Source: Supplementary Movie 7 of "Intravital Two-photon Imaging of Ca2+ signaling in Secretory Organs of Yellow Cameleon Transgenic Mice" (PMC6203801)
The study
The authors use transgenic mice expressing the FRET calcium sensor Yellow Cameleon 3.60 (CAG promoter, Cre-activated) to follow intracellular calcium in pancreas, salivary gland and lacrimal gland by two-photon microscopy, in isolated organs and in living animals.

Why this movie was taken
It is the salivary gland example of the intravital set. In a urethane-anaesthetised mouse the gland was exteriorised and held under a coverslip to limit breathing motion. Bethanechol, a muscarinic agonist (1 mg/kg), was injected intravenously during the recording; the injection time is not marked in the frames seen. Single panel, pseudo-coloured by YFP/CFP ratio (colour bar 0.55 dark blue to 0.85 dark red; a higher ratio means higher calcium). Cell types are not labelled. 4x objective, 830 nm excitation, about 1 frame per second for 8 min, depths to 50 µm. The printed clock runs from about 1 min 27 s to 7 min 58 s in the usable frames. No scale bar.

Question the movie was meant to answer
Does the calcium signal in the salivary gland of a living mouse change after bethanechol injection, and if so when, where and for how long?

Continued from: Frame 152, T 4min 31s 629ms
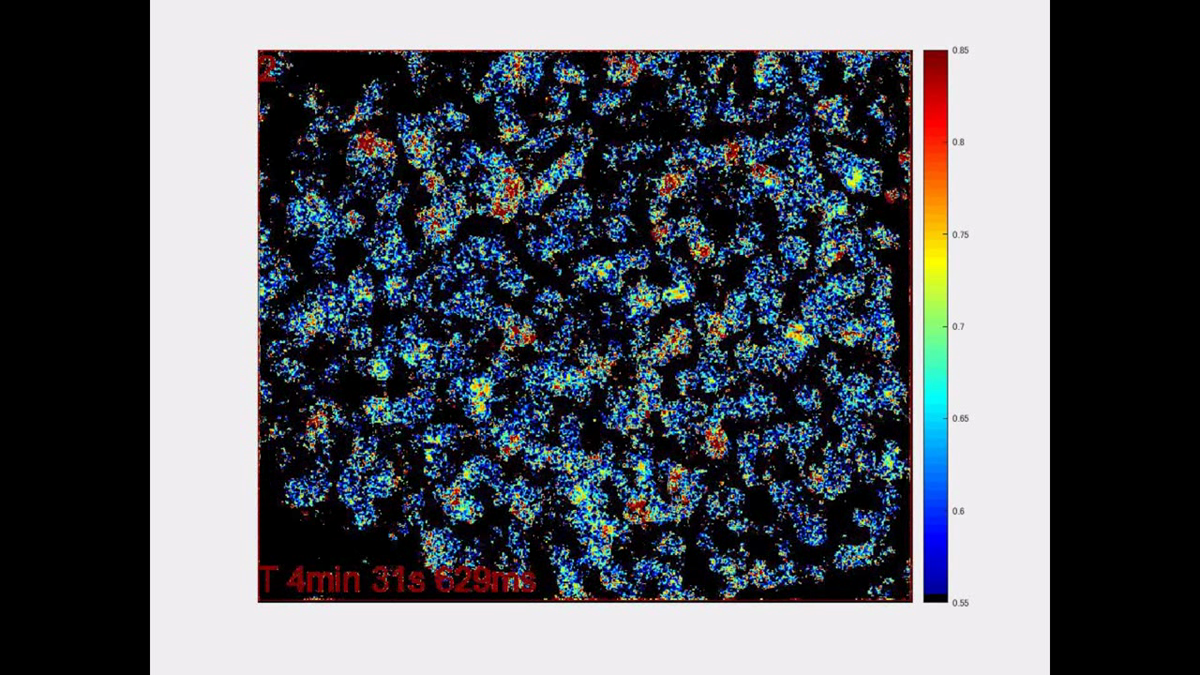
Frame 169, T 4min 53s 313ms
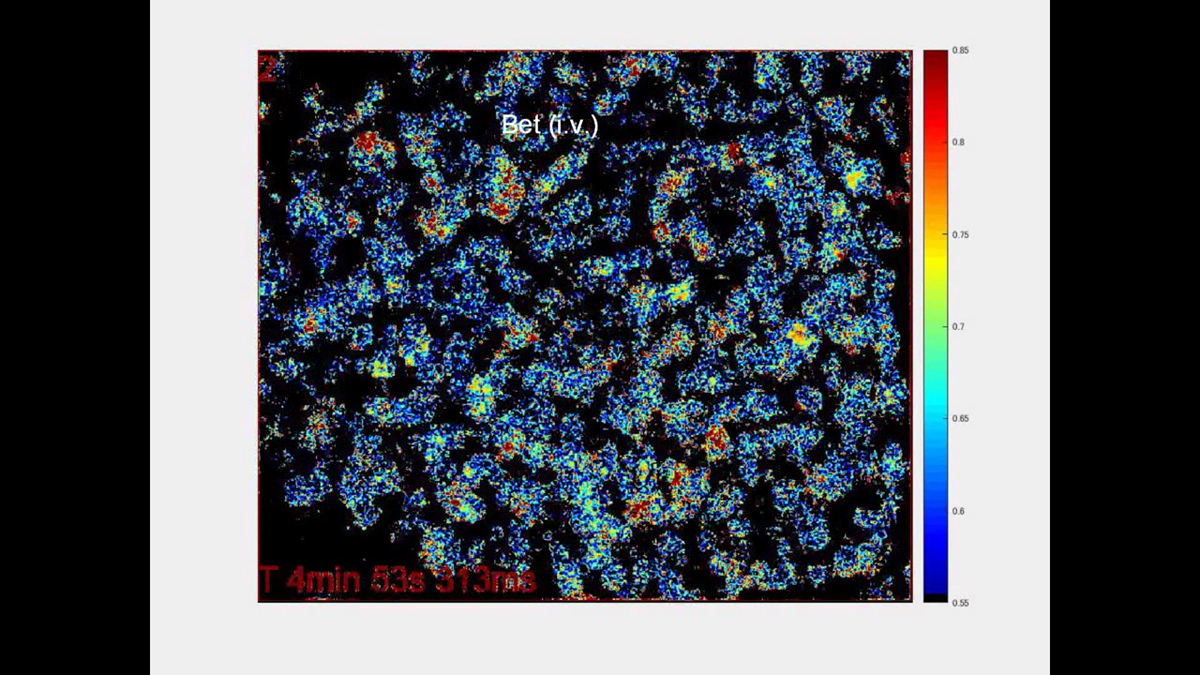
Bethanechol now enters the circulation: the label "Bet (i.v.)" appears while the clock reads 4 min 42 s, so everything before it was a true pre-drug baseline. This corrects my earlier suggestions that the drug might already be present but too weak or local to detect. The quiet, the patchy high ratios and the slow decline therefore belong to the unstimulated gland.

At 4 min 53 s, about 11 s after the label was first seen, the first change appears. More tissue becomes visible toward the lower right, where clusters fill out, and the visible area of the whole field grows by about 7%, more than in any step before. Inside the clusters, though, the share of high ratios hardly moves, apart from some extra high values near the lower right. This could be the leading edge of a weak calcium rise, lifting tissue above the lower end of the scale, or the gland beginning to move. The drug probably still has to reach the gland and leave its capillaries before enough M3 receptors are occupied to release much stored calcium.

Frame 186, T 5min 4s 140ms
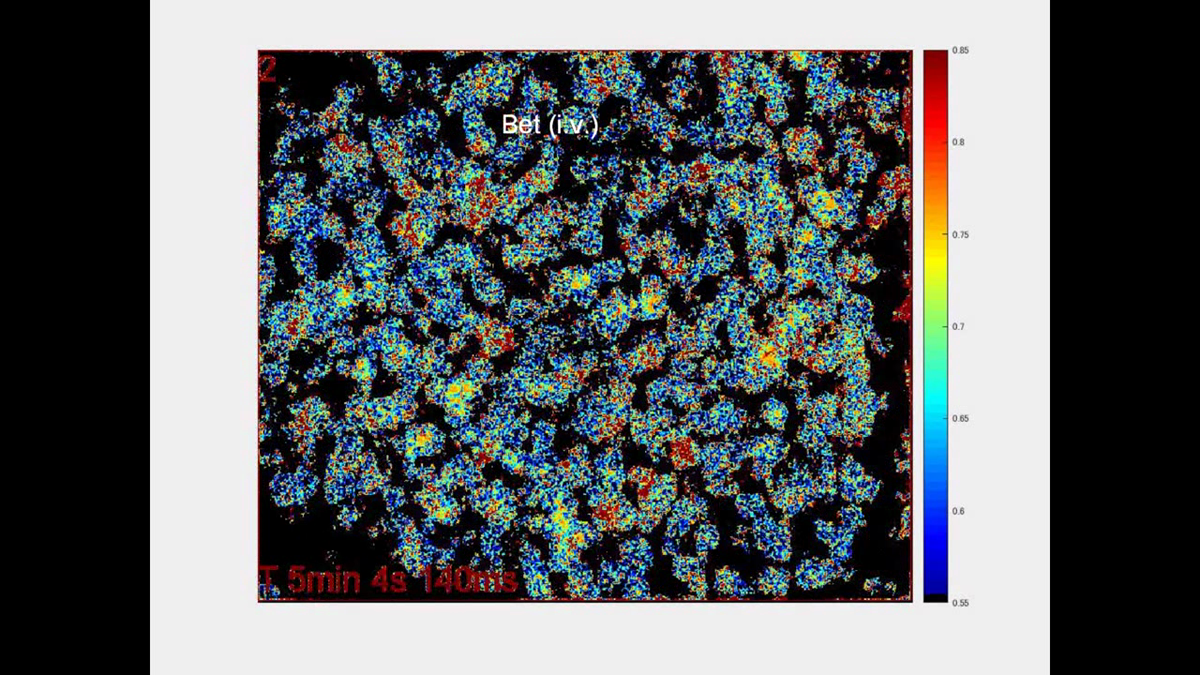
The presumed acini now appear to begin responding to bethanechol, with calcium rising in many clusters at once about 22 s after the injection label was first seen. Areas mostly near 0.58–0.68 now hold many more pixels at 0.65–0.75 and above, most clearly right of centre, while other clusters stay mixed with low values. The clusters also fill in, as expected if more pixels climb above the 0.55 floor.

A near-simultaneous rise in separate clusters fits a drug delivered by blood better than a wave passed from cell to cell, though an 11 s step would hide a fast spread. M3-driven release of stored calcium through IP3 is the probable source.

The gland also shifts sideways, carrying the recognisable high-ratio patches with it. The injection itself, or altered breathing or blood flow, could cause this. A new focal plane may therefore contribute to the fuller clusters, but earlier, smaller shifts gave mixed changes rather than this shared increase. Persistence will be the test.

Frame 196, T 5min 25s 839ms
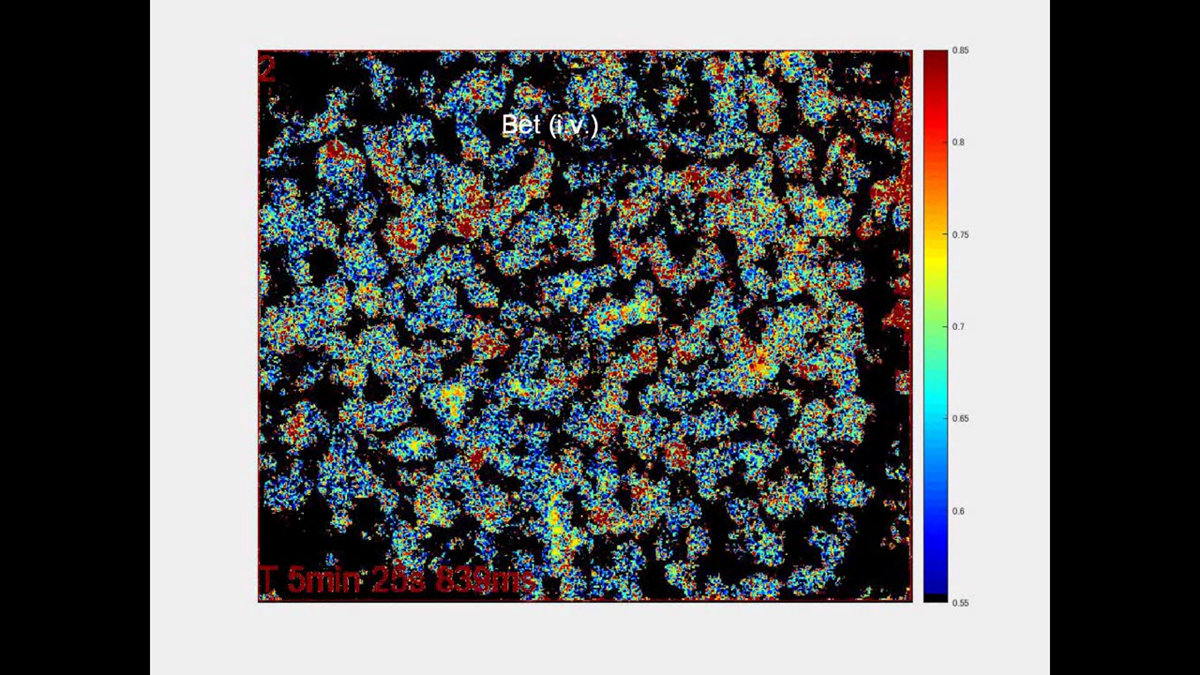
The calcium response passes its first test: it strengthens by 5 min 15 s, about 33 s after the injection label was first seen, and is still present 11 s later, though slightly weaker. At 5 min 15 s the presumed acini carry more ratios at 0.65–0.75 and above, most densely right of centre. By 5 min 26 s some of those clusters have eased, yet many across the field, including on the left, remain above their pre-drug level of 0.58–0.68.

Such a shared rise supports muscarinic activation over the mixed changes that focus shifts gave before. IP3-driven store release probably built the early rise, and calcium entry may now be holding part of it while pumps return calcium to the stores and out of the cell. Bethanechol resists cholinesterase, so its drive should outlast a nerve pulse. The easing is less certain, because outlines shift and gaps widen again, so changed focus may contribute. Fluid secretion itself is not visible here.

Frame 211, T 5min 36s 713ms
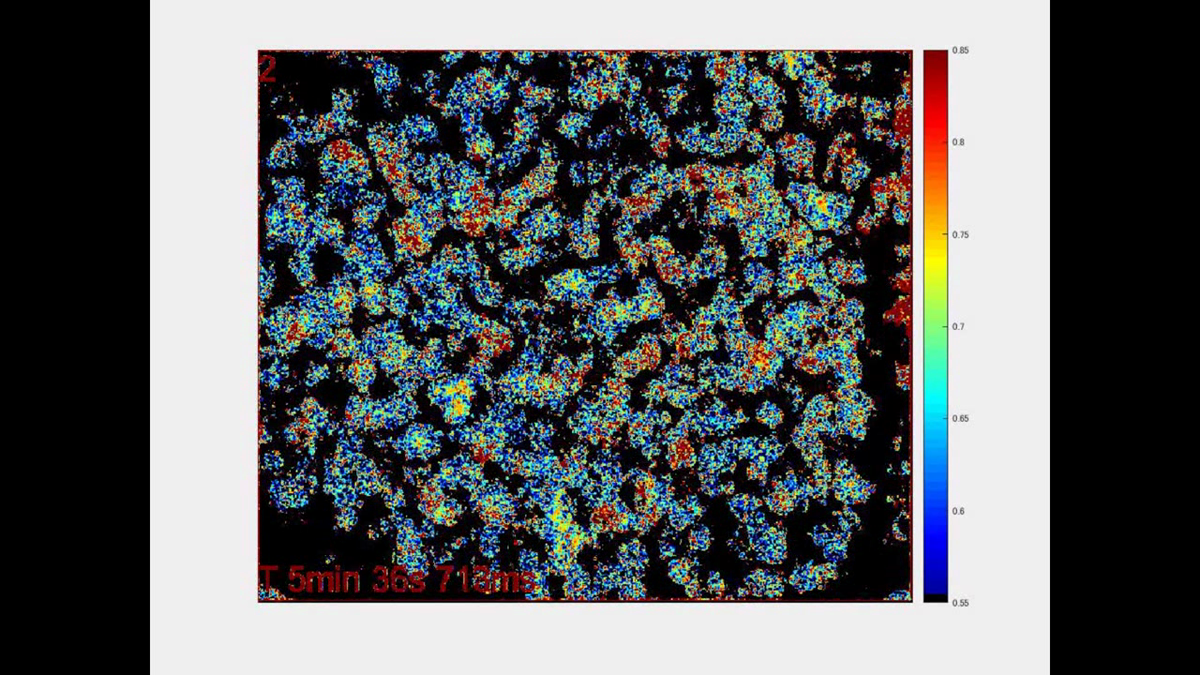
The calcium response is past its peak by 5 min 36 s, about 54 s after the injection label was first seen. Most of the gland shares the fall: the area above a ratio of 0.70, about 8% of the field before the drug and 25% at 5 min 15 s, is now near 20%. Many presumed acini still mix ratios of 0.65–0.75 and above with lower values, so they remain well above rest. This shape, an early peak and a slower decline, fits a burst of IP3-driven store release followed by partial clearance by pumps, with calcium entry probably holding the rest. Oscillations that are out of step between cells could be hidden in the average.

The even patch near the right edge of the gland now reaches about 0.79, from about 0.74 before the drug. Its cells therefore probably carry a working sensor and respond to the agonist, which weakens pure autofluorescence as the explanation there. The two even patches left of centre hold near 0.73–0.75.

The "Bet (i.v.)" label is now gone. It may mark the length of the injection or only when the caption was shown, so the calcium level cannot yet be tied to the end of drug delivery.

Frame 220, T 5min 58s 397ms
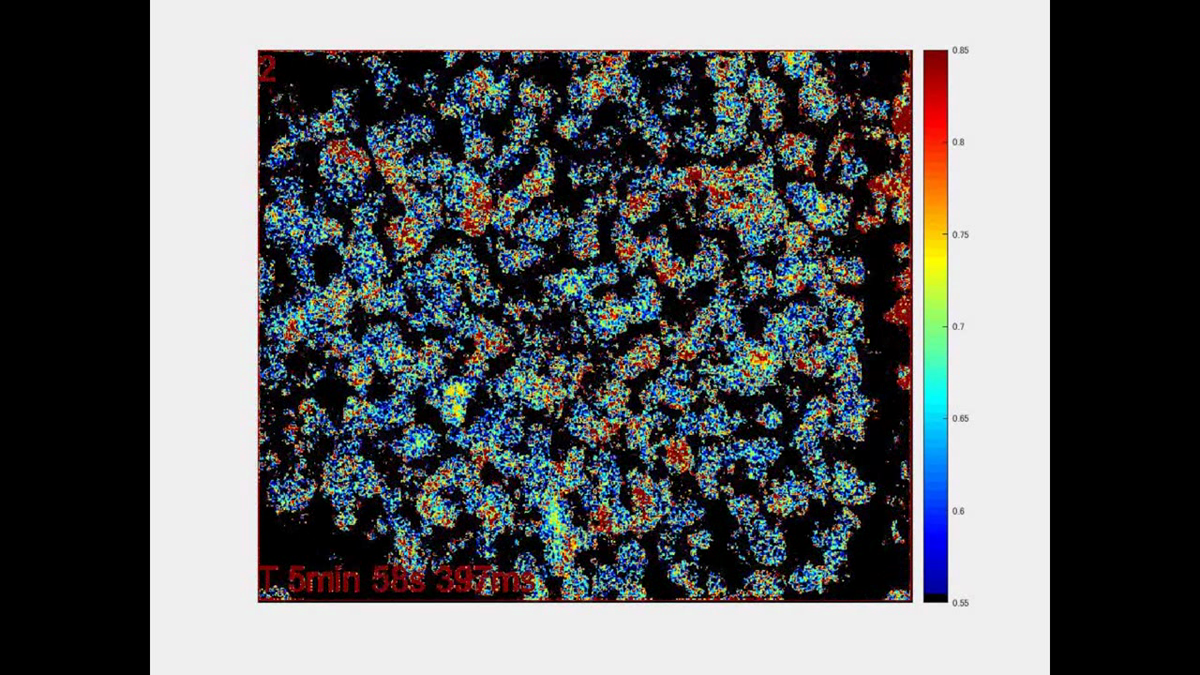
The bethanechol response keeps easing, about 76 s after the injection label was first seen. The area above a ratio of 0.70 goes from about 20% of the field at 5 min 36 s to 19% at 5 min 48 s and 18% at 5 min 58 s, so roughly 40% of the peak rise has gone. More low values appear among the presumed acini, yet many clusters keep a mixed, raised signal.

A gradual decline fits pumps returning calcium to the stores and out of the cell as receptor drive or IP3 production weakens; bethanechol may also be leaving the blood. The cluster pattern stays nearly the same from view to view, so a change of depth is a poor explanation for a fall that continues in the same direction at each step. The elongated even patch at lower centre and the larger one left of centre stay near 0.71, so the decline is clearest in the ordinary, lower-ratio clusters.

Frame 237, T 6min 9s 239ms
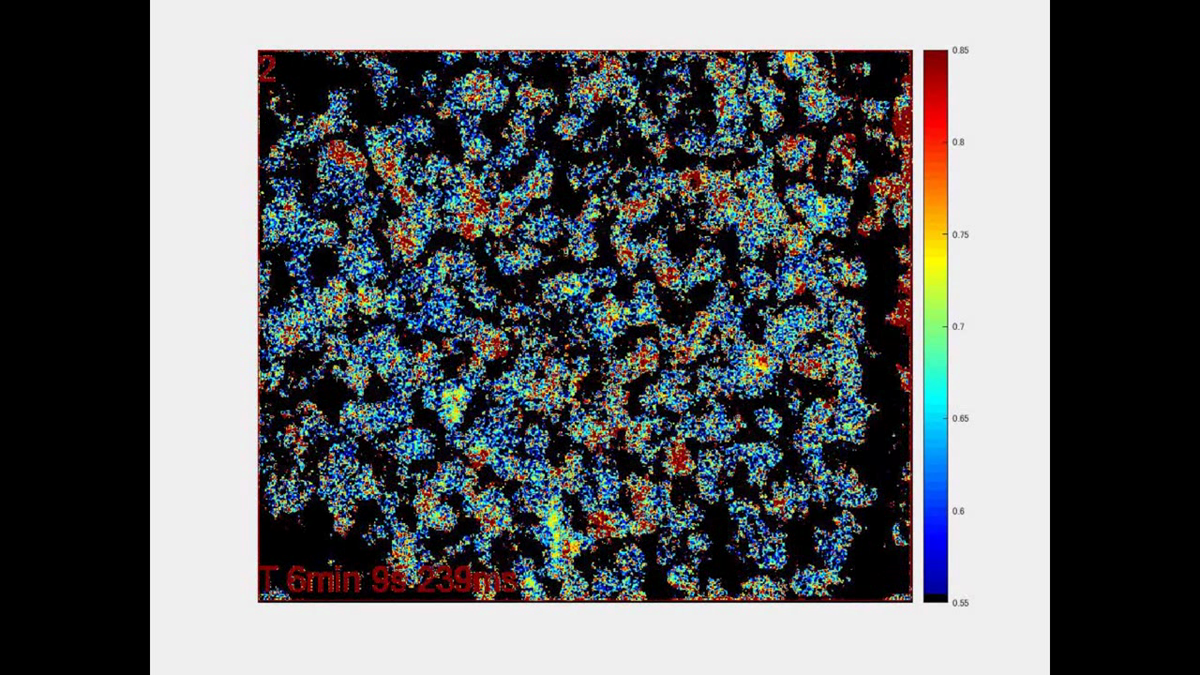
The bethanechol response has lost about half of its peak rise by 6 min 9 s, about 87 s after the injection label was first seen and 54 s after the peak. The area above a ratio of 0.70 is now near 17% of the field, against 25% at the peak and 8% before the drug, and about two thirds of the gland's regions fall in this step. Recovery is therefore under way, although many presumed acini still mix ratios of 0.65–0.75 and above with low values. Receptor drive that weakens while pumps keep clearing calcium would fit, with store-operated entry probably slowing the return.

Single patches still move in opposite directions between views, within the scatter seen before the drug, so they say little about individual cells. The decline shows only when many clusters are taken together, and unsynchronised oscillations between cells could be hidden in it.

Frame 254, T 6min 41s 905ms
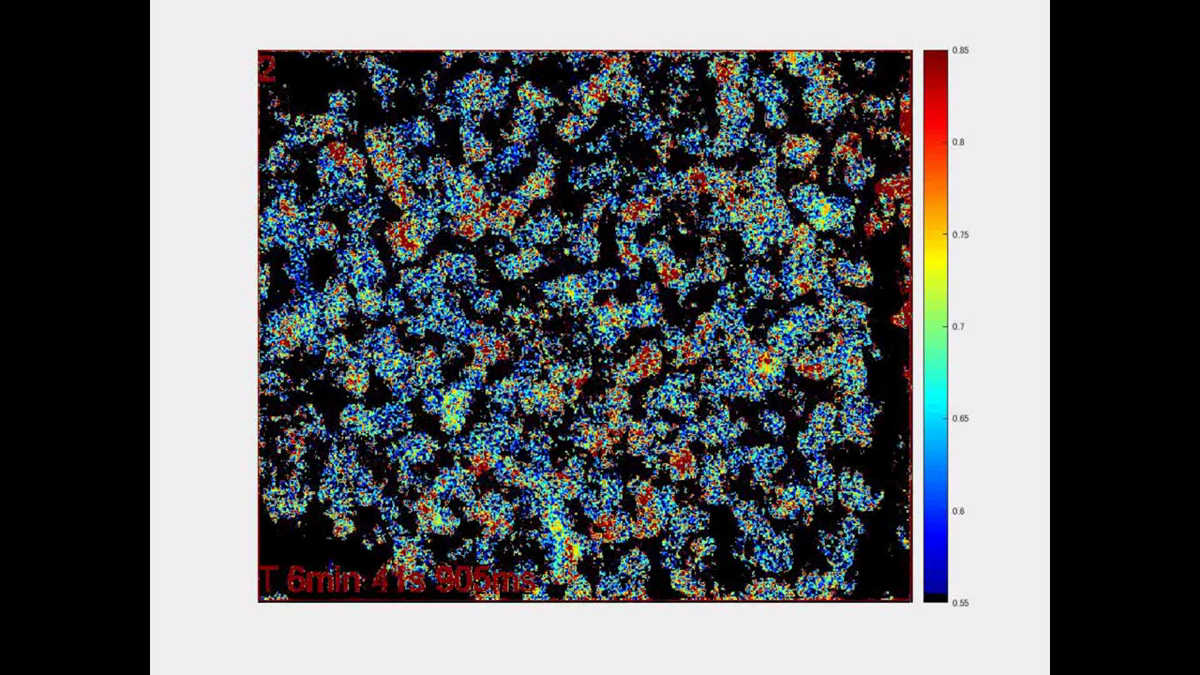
The fall in calcium pauses: the presumed acini hold a steady, raised level through 6 min 42 s, about 120 s after the injection label was first seen. The area above a ratio of 0.70 stays at 16–17% of the field at 6 min 20 s, 6 min 31 s and 6 min 42 s, about half of the peak rise. There is no gland-wide dip and rebound, and so no sign of synchronised calcium oscillation between clusters.

A level that holds for about half a minute fits weak, lasting M3 drive in which calcium entry nearly balances the pumps. Isolated salivary acinar cells show such a peak and plateau at high agonist doses (PMC8352588). The pause is short, so it may be only a slower stretch of the same recovery.

The saturated patch at lower centre persists, and the larger even patch left of centre stays near 0.70. Both were high before the drug, so their persistence says little about muscarinic drive.

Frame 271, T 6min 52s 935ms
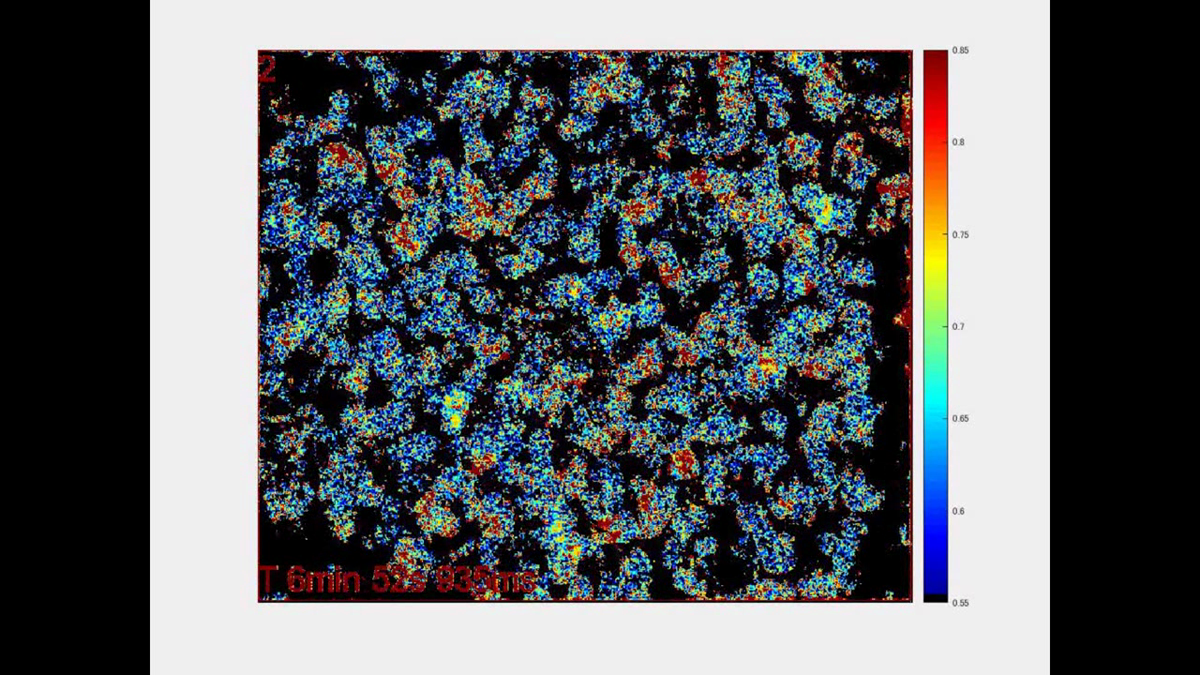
The presumed acini hold their mixed, modestly raised ratios at 6 min 53 s, about 131 s after the injection label was first seen. The area above a ratio of 0.70 is still about 16% of the field, twice the pre-drug share, with no second rise and at most a slight fall. This is compatible with weak muscarinic drive still nearly balanced by calcium pumps and calcium entry.

The saturated patches and the elongated even patch at lower centre keep their ratios within their usual scatter, and the cluster pattern matches the previous view, so no cell or cluster stands out as behaving differently. In mice imaged in vivo, nerve-driven oscillations in acinar cells ran at about one per second (PMC8352588). Views about 11 s apart could not follow them, so a steady plateau inside each cell is not established.

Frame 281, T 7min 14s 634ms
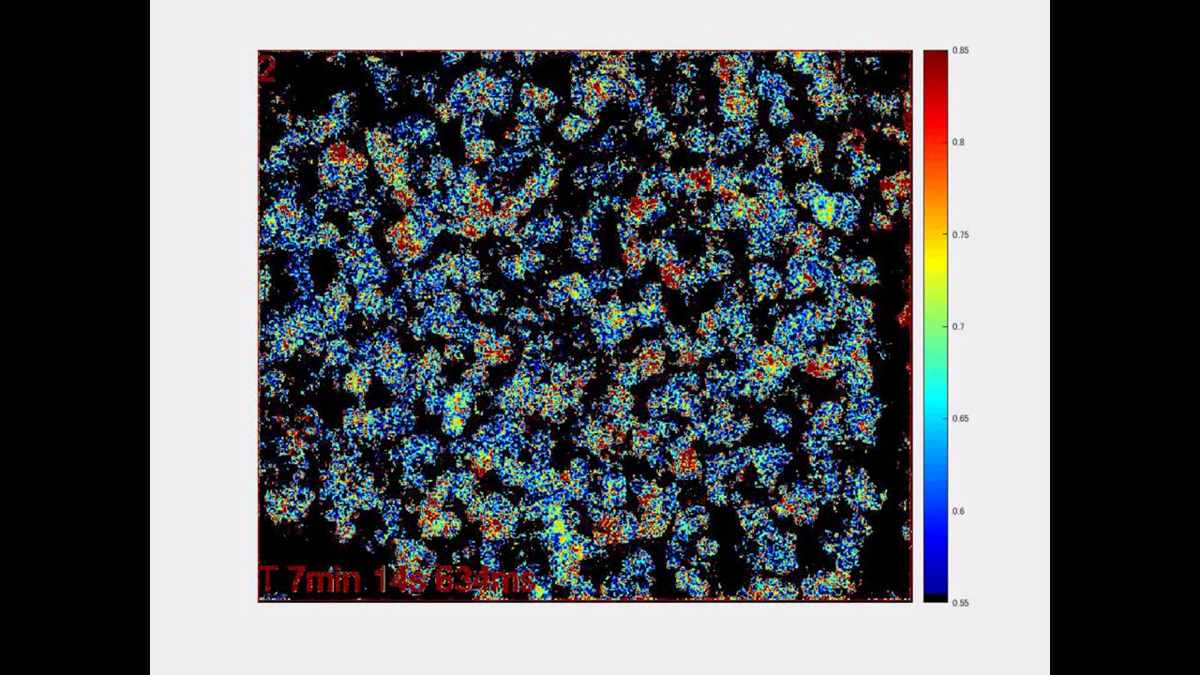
Recovery resumes: the presumed acini lose some of their raised signal by 7 min 15 s, about 152 s after the injection label was first seen. The area above a ratio of 0.70 falls to about 15% of the field at 7 min 4 s and just under that at 7 min 15 s, leaving about 40% of the peak rise. The visible tissue area also shrinks a little in most regions, as expected if more tissue drops below the lower end of the scale. Pumps clearing calcium as muscarinic drive weakens would explain this, and no second rise interrupts it.

The gaps between clusters widen with this loss, without a clear change in the pattern of the clusters, so a new depth is not needed to explain it. The saturated patches along the horseshoe of clusters right of upper centre keep their places. Being at the colour ceiling, they cannot show whether calcium is falling unless it drops well below 0.85, so they give little evidence about recovery.

